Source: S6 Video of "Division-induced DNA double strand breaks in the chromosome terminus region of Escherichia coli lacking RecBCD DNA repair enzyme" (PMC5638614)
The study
The authors use sequencing and live fluorescence microscopy to study the chromosome terminus region in growing Escherichia coli that lack the DNA double-strand break repair enzyme RecBCD, and test which terminus processes matter for what happens there.

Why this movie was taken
It is one of several examples of the ftsKΔCTer recB double mutant, which lacks RecB and also the C-terminal domain of the septum protein FtsK (the part that moves DNA and activates chromosome dimer resolution). Green is yGFP-ParB, made constitutively from the chromosome; it binds a parS site inserted at ydeV, close to dif in the terminus, so each copy of that locus should appear as a green focus. The magenta is not explained, but is probably the bright-field image. Cells grow on an M9 glucose agarose pad at 30°C, one picture every 10 min. The white number is the frame number (1 to 61, about 10 h). Scale bar 2 µm. Symbols on some frames were added by the authors.

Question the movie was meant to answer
How do the number and position of the terminus foci change in each cell and its descendants as these bacteria grow and divide?

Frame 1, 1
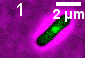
This single *E. coli* cell carries a circular chromosome whose two replication forks meet in the terminus, near dif. In normal cells the terminus is copied late, and the sister termini stay near midcell until division. There, FtsK's N-terminal part helps build the septum, while its C-terminal motor pumps DNA toward dif and activates XerCD to resolve chromosome dimers. This mutant keeps the division role but lacks the motor, so unresolved dimers or lagging termini could be caught by the closing septum. It also lacks RecBCD, so a broken end cannot be repaired by the usual recombination route and is open to degradation by other nucleases.

ParB bound at ydeV reports whether that locus is present. If the locus were lost, the focus should vanish while free ParB remained, so following foci through divisions tests whether both daughters inherit a terminus.

The cell is now a rod of about 3 µm with no clear constriction, so it has probably not begun visible septation. ParB forms one focus near midcell over a fainter diffuse pool, so the locus is present. The focus is slightly irregular, and could be one copy or two unseparated sisters; one frame cannot tell.

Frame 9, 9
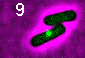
The mother divides, but only one daughter keeps a detectable terminus locus. The ParB focus stays at midcell as the septum constricts around it (clock 4 to 5), and no second focus is seen moving into the other half. Once the daughters part, by clock 6, the asterisked cell has only diffuse ParB and is still focusless at clock 9, so a focus briefly out of the focal plane is unlikely. Its sister has a weak, spread signal near the new pole at clock 6, then a compact focus near midcell by clock 7, so the locus crosses from the new pole to the cell centre within about 10 min.

The septum probably closed across terminus DNA linking the two chromosomes, breaking it, and other nucleases then removed ydeV from one side. Both copies passing into one daughter would look similar. If this was breakage, FtsK's DNA pump and dimer resolution were not needed for it.

Both daughters elongate by about a fifth between clock 6 and 9, so the focusless cell is still growing despite the apparent loss.

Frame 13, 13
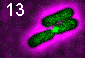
The focus-bearing daughter reaches its own division with its terminus DNA again at the septum. It has lengthened by almost half since clock 9. ParB stays in one focus near midcell, the cell pinches there at clock 12, and by clock 13 the constriction is deep with the focus beside it, mostly on the half nearer its sister. The other half shows only diffuse ParB, so no separated second terminus is visible. The focus may hold unseparated sister loci, or only one locus may remain. This resembles the mother's division, and probably reflects terminus DNA from one chromosome still crossing the septum, but whether a daughter loses it is not yet decided.

The focusless sister has hardly lengthened and shows no constriction. This qualifies my earlier remark that it was growing: its growth has nearly stalled, plausibly because its chromosome is broken and unrepaired. It keeps diffuse ParB, so the missing focus is not due to missing reporter.

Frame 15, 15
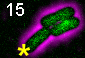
The focus-keeping lineage repeats the outcome of the first division. The septum finishes closing by clock 14, and the asterisked daughter has only diffuse, slightly uneven ParB at both clock 14 and 15, so it probably lacks the ydeV locus. Its sister keeps the signal, but the bright spot that sat at the septum becomes a broad, weak cloud that moves toward that cell's middle. The cell outlines also soften in these two frames, so defocus probably explains much of the spread, though a locus moving freely once released from the septum could add to it.

Two losses in a row, about 80 to 90 min apart, suggest an inherited defect rather than independent accidents. In recB cells, published work proposes that one replication fork breaks, leaving a circular chromosome with a linear tail; the septum cuts the tail near dif, and the next round of replication extends it again so that it is cut again (PMC5862497). That would give the repeat seen here. Uneven segregation of both copies is not excluded; two foci appearing in the retaining cell before it could re-replicate would favour it.

The first focusless cell still shows little growth and no constriction.

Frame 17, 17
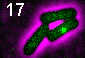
The retaining daughter recovers a single, compact terminus focus after division, as its predecessor did after the first one. The broad ParB cloud draws in to a bright spot by clock 16 and is sharp at midcell by clock 17, so the ydeV locus is present and has moved from the new pole to the cell centre. The earlier blur was therefore temporary, probably from fast locus motion or defocus rather than ParB leaving damaged DNA.

Only one focus appears. That gives no support to both copies having entered this cell, though two sisters lying together would look the same. Breakage of the other copy remains the simpler reading.

The asterisked daughter stays focusless for a fourth frame, with diffuse ParB throughout, which makes loss of ydeV more convincing. It still elongates, so losing the locus does not stop growth at once. The first focusless cell barely lengthens and shows no constriction, perhaps what awaits its newer counterpart.

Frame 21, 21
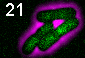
The retaining cell is growing fast and heading for a third division with its terminus again at the future septum. It lengthens by about 40% in 40 min, and a shallow indentation appears near midcell at clock 21. Its single ParB focus shifts from one side of the cell to the other but stays near midcell, so the locus is mobile yet held at the division zone. No second focus separates, as expected if sister termini remain together or linked by DNA that will cross the septum. The focus is broader at clock 21, but the whole image is dimmer and softer, so this need not mean ParB is leaving.

Both focusless cells lengthen only by about a tenth, consistent with impaired growth. Neither regains a focus. The one whose pole abuts the other two narrows near its middle at clocks 20 to 21, and its diffuse ParB thins there by about a third, so it has probably begun to septate despite losing ydeV, although contact with its neighbour could contribute to that shape. The growth of the first focusless cell is better read as slow than as stalled.

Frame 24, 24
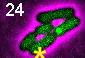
The focus-keeping lineage divides a third time with the same outcome: one daughter takes all the visible ParB focus, and the other, now asterisked, shows only diffuse ParB. The constriction deepens beside the focus, which by clock 23 is compact and lies just on one side of it. At clock 24 it is still there, at the retaining daughter's new pole, and no second focus appears across the septum.

The three divisions are about 90 min apart, so this lineage keeps cycling while shedding a focusless sister each time. That strengthens the case for a heritable defect, plausibly a broken terminus tail that is replicated and trapped again by each septum, without FtsK's C-terminal motor. The focus has not dispersed as it did after the second division. Its brightness owes something to sharper focus, so it does not show extra locus copies.

In the focusless cell alongside, the notch deepens until ParB there drops to about half its level in the two halves, much as it does between the sisters now parting. Septation is therefore well advanced, about 100 min after this cell was born, in step with its sister.

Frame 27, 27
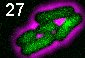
The retaining daughter moves its terminus locus from the new pole back toward midcell, as its predecessors did after the first two divisions. The ParB focus stays near the new pole, shifting only slightly, through clock 26, then appears by clock 27 as a broader, weaker cloud near the cell centre. In normal cells the terminus also moves from the new pole to midcell as the cycle advances (PMC10657355), so this chromosome probably still organises itself fairly normally despite the presumed damage. The outlines are soft at clock 27 too, so the spread is probably mostly defocus, and earlier clouds became compact again; this is not evidence of loss.

The newest focusless sister keeps only diffuse ParB over 30 min, which supports loss of ydeV, and it still elongates. The older focusless cells regain no focus. In the notched one, ParB at the notch falls to less than half its level on either side and the halves lie at an angle to each other, so it has probably completed septation into two short focusless cells that stay in contact; a very narrow remaining bridge would look similar.

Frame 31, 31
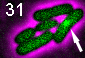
The retaining cell has brought its terminus back to the future division site for a fourth cycle, but it is growing more slowly than before. The broad ParB cloud near midcell gathers into one compact focus by clock 28, confirming that ydeV was never lost. As the cell lengthens by roughly 15% between clock 28 and 31, about half the gain over the same stage of the previous cycle, the focus settles almost exactly at its middle, where the authors' arrow points at clocks 30 and 31. No second focus separates and no clear constriction is visible. The earlier rhythm of about 90 min would put the next division around clock 33, yet the slower elongation suggests that this cycle is already disturbed while the locus is still present.

The focus is weaker and more ragged at clock 31. Locus motion or defocus could explain this as earlier, so early breakage cannot be inferred.

The focusless cells recover no focus. The newest one is still lengthening. The two short cells either side of the old notch remain distinct, with a persistent gap in ParB between them, as expected if septation was completed after ydeV loss.

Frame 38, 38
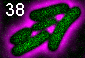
The last lineage with a detectable terminus locus loses it, this time without dividing. The ParB focus at midcell, still bright at clock 31, is gone at clock 32, where the authors put a cross, and does not return by clock 38. That is far longer than the earlier cloud stages, so defocus is unlikely. Diffuse ParB fills the cell and looks relatively stronger just after the loss, perhaps because ParB was released from parS.

No constriction was visible, so a closing septum cannot easily explain this event. The inherited broken terminus DNA, or a separate break, may have been degraded through ydeV by nucleases other than RecBCD. Any unseparated sister copies must also have been lost, or only one copy was there. Another ftsKΔCTer recB family in this study also has a cell that loses its focus without dividing.

My expected division around clock 33 does not occur. The cell lengthens by about a quarter in 70 min, keeping its pace for the first 30 min and then slowing. Apart from unrepaired breaks, a likely brake is HipA: the hipAB toxin-antitoxin genes lie beside dif, and in recB cells that degrade this region the toxin blocks proliferation (PMC5862497). The older focusless cells change little and regain no focus.

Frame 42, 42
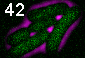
The whole family now persists without any detectable terminus locus, and nothing reverses the loss. Single bright ParB pixels change place from frame to frame and are noise; no stable focus forms in any cell by clock 42. That fits real loss of ydeV: once a cell has no intact copy to use as template, it cannot restore the sequence. All the cells still hold diffuse ParB, so they have not lysed, and the locus could still be reported if it were there.

Growth is minimal. The longest cell extends by perhaps 5% over 40 min, though weakening bright-field contrast makes its poles hard to place. No new constriction appears, and the two short cells from the old notch stay end to end. About 180 min have passed since the third division, twice the earlier 90 min cycle, so division of the last focus-bearing lineage has probably stopped or is badly delayed. Unrepaired chromosome ends and HipA toxicity after loss of the genes beside dif are the likeliest causes. An SOS block to septation is less likely, because induction of SOS by double-strand ends requires RecBCD (PMC5862497). Crowding or ageing of the pad could still add to the slowing.

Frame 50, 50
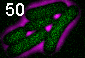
The family stays alive in outline but arrested, with no terminus locus returning in any cell. ParB is diffuse and grainy throughout, and no bright grain holds its place from one time point to the next. The absence of ydeV in the last cell to lose it has now lasted about 180 min, so the loss looks permanent. Retained ParB argues that the envelopes are intact, though it does not show that the cells are metabolically active.

Elongation has nearly ceased: any lengthening is a few percent at most, within the uncertainty of where the poles lie as bright-field contrast shifts. No cell starts a new constriction, and the two short cells from the old notch stay side by side. About 260 min have passed since the third division, nearly three of the former cycles. Cells that lost the locus hours apart now behave alike, as expected if each carries an irreparable chromosome. A deteriorating pad is a weaker explanation: in the study's recB and other ftsKΔCTer recB families, cells with a focus are still dividing at comparable times, although a little more slowly in the recB one.

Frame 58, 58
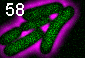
The family remains arrested and without a terminus locus. Over another 80 min the cells neither lengthen measurably nor start a new constriction; the long outer cell, whose poles are clearly visible at clock 58, spans the same length as it did earlier in the interval. ParB is still only diffuse, and no focus appears even when the outlines become crisp at clock 58, so poor focus is not hiding a stable ydeV focus. The last cell to lose the locus has now lacked it for about 260 min.

The crisp outlines at clock 58 again show the two short cells from the old notch end to end, with ParB between them still less than half the level on either side, so the septum probably closed long ago without the cells moving apart. Every cell keeps its rod shape and its ParB, which argues against lysis. The arrest therefore looks like lasting loss of proliferation rather than cell disintegration, probably because broken chromosomes cannot be repaired without RecBCD and genes beside dif are gone, with pad exhaustion at most a contributor.

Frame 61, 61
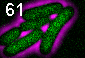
The family ends the movie arrested, and no cell has regained a terminus locus. In the last 30 min the cells neither lengthen nor start a new constriction, and ParB stays diffuse, its bright grains changing place between time points. The last cell to lose ydeV has now lacked a focus for about 290 min, and the two short cells from the old notch are still end to end.

Over the whole movie, no cell showed two clearly separated foci. At each of three divisions the single visible focus went to one daughter and the other had none; the last focus then vanished without division. One focusless daughter probably divided once more, and then its products stopped too. The divisional losses fit a broken terminus tail, inherited and cut again at each septum. Since these cells lack FtsK's C-terminal domain, its DNA pumping and dimer resolution are not required for this pattern. The final loss probably reflects degradation reaching ydeV, but the movie shows only the locus, not the DNA ends, so breakage remains an inference.

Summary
In *E. coli*, the terminus is copied late and the sister termini stay near midcell until division. This mutant lacks FtsK's DNA pump and dimer activation, and cannot repair broken ends through RecBCD. ParB bound at ydeV shows whether the locus is present.

The starting cell holds one midcell focus (0 min). At its division (clock 6, about 50 min) one daughter keeps the focus and the other has only diffuse ParB. The keeper repeats this at clock 14 (130 min) and clock 24 (230 min), each time re-centring its locus before the next division. In the fourth cycle it elongates more slowly, and at clock 32 (310 min) the last focus vanishes without visible constriction. No focus returns, growth fades, and the family stays arrested but intact to clock 61 (600 min). The second focusless cell constricts from clock 20 and has probably septated into two short cells by about clock 26.

Probably terminus DNA was cut at each septum. In recB cells, published work traces this to a broken replication fork, whose linear chromosome tail is cut near dif and rebuilt every generation (PMC5862497). The breaks themselves were not seen.

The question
The movie answers the question clearly for this family. No cell shows two separated foci. The single focus sits at midcell before each division, goes to one daughter near the new pole, then returns to midcell. The number of cells with a focus therefore stays at one while focusless relatives accumulate (clocks 6, 14 to 15 and 24), then falls to zero at clock 32. Clock 42 and clock 61 confirm no recovery.

It answers the mechanism only partly. Unseparated sister loci cannot be resolved, and uneven segregation could mimic breakage. One family cannot give frequencies; it shows only that this pattern can occur without FtsK's C-terminal domain. The study's recB movie, with this domain intact, also has repeated loss of the focus from one daughter, but with two foci sometimes visible before division.

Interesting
1. The focus spreads into a cloud after leaving the septum (clocks 6, 14 to 15, 27), then becomes compact again. The later clouds come when the cell outlines are also soft, so defocus probably explains much of them; the outlines are sharp at clock 6, where fast movement of the released locus is more plausible. Fast imaging with z-stacks and a second, distant locus would test it.

2. The last focus disappears without visible septation, after elongation had already slowed. Another family of this genotype also has such a loss. Degradation may have reached ydeV from an older break, or a new break may have formed. I am confident of the loss, unsure of its route. Labelling loci at increasing distances from dif would show whether they vanish in order; removing candidate nucleases should delay it.

3. Focusless cells elongate slowly and then stop, yet one probably divides first. The hipAB toxin-antitoxin genes lie beside dif, and their degradation blocks proliferation of recB cells that lose this region (PMC5862497); a cell might divide before the toxin acts. An SOS block is less likely, as its induction by double-strand ends needs RecBCD. Cells with a focus in sibling movies still divide late, so pad exhaustion is a weaker explanation. Deleting hipA should let focusless cells grow on, and a membrane dye would confirm the septum.

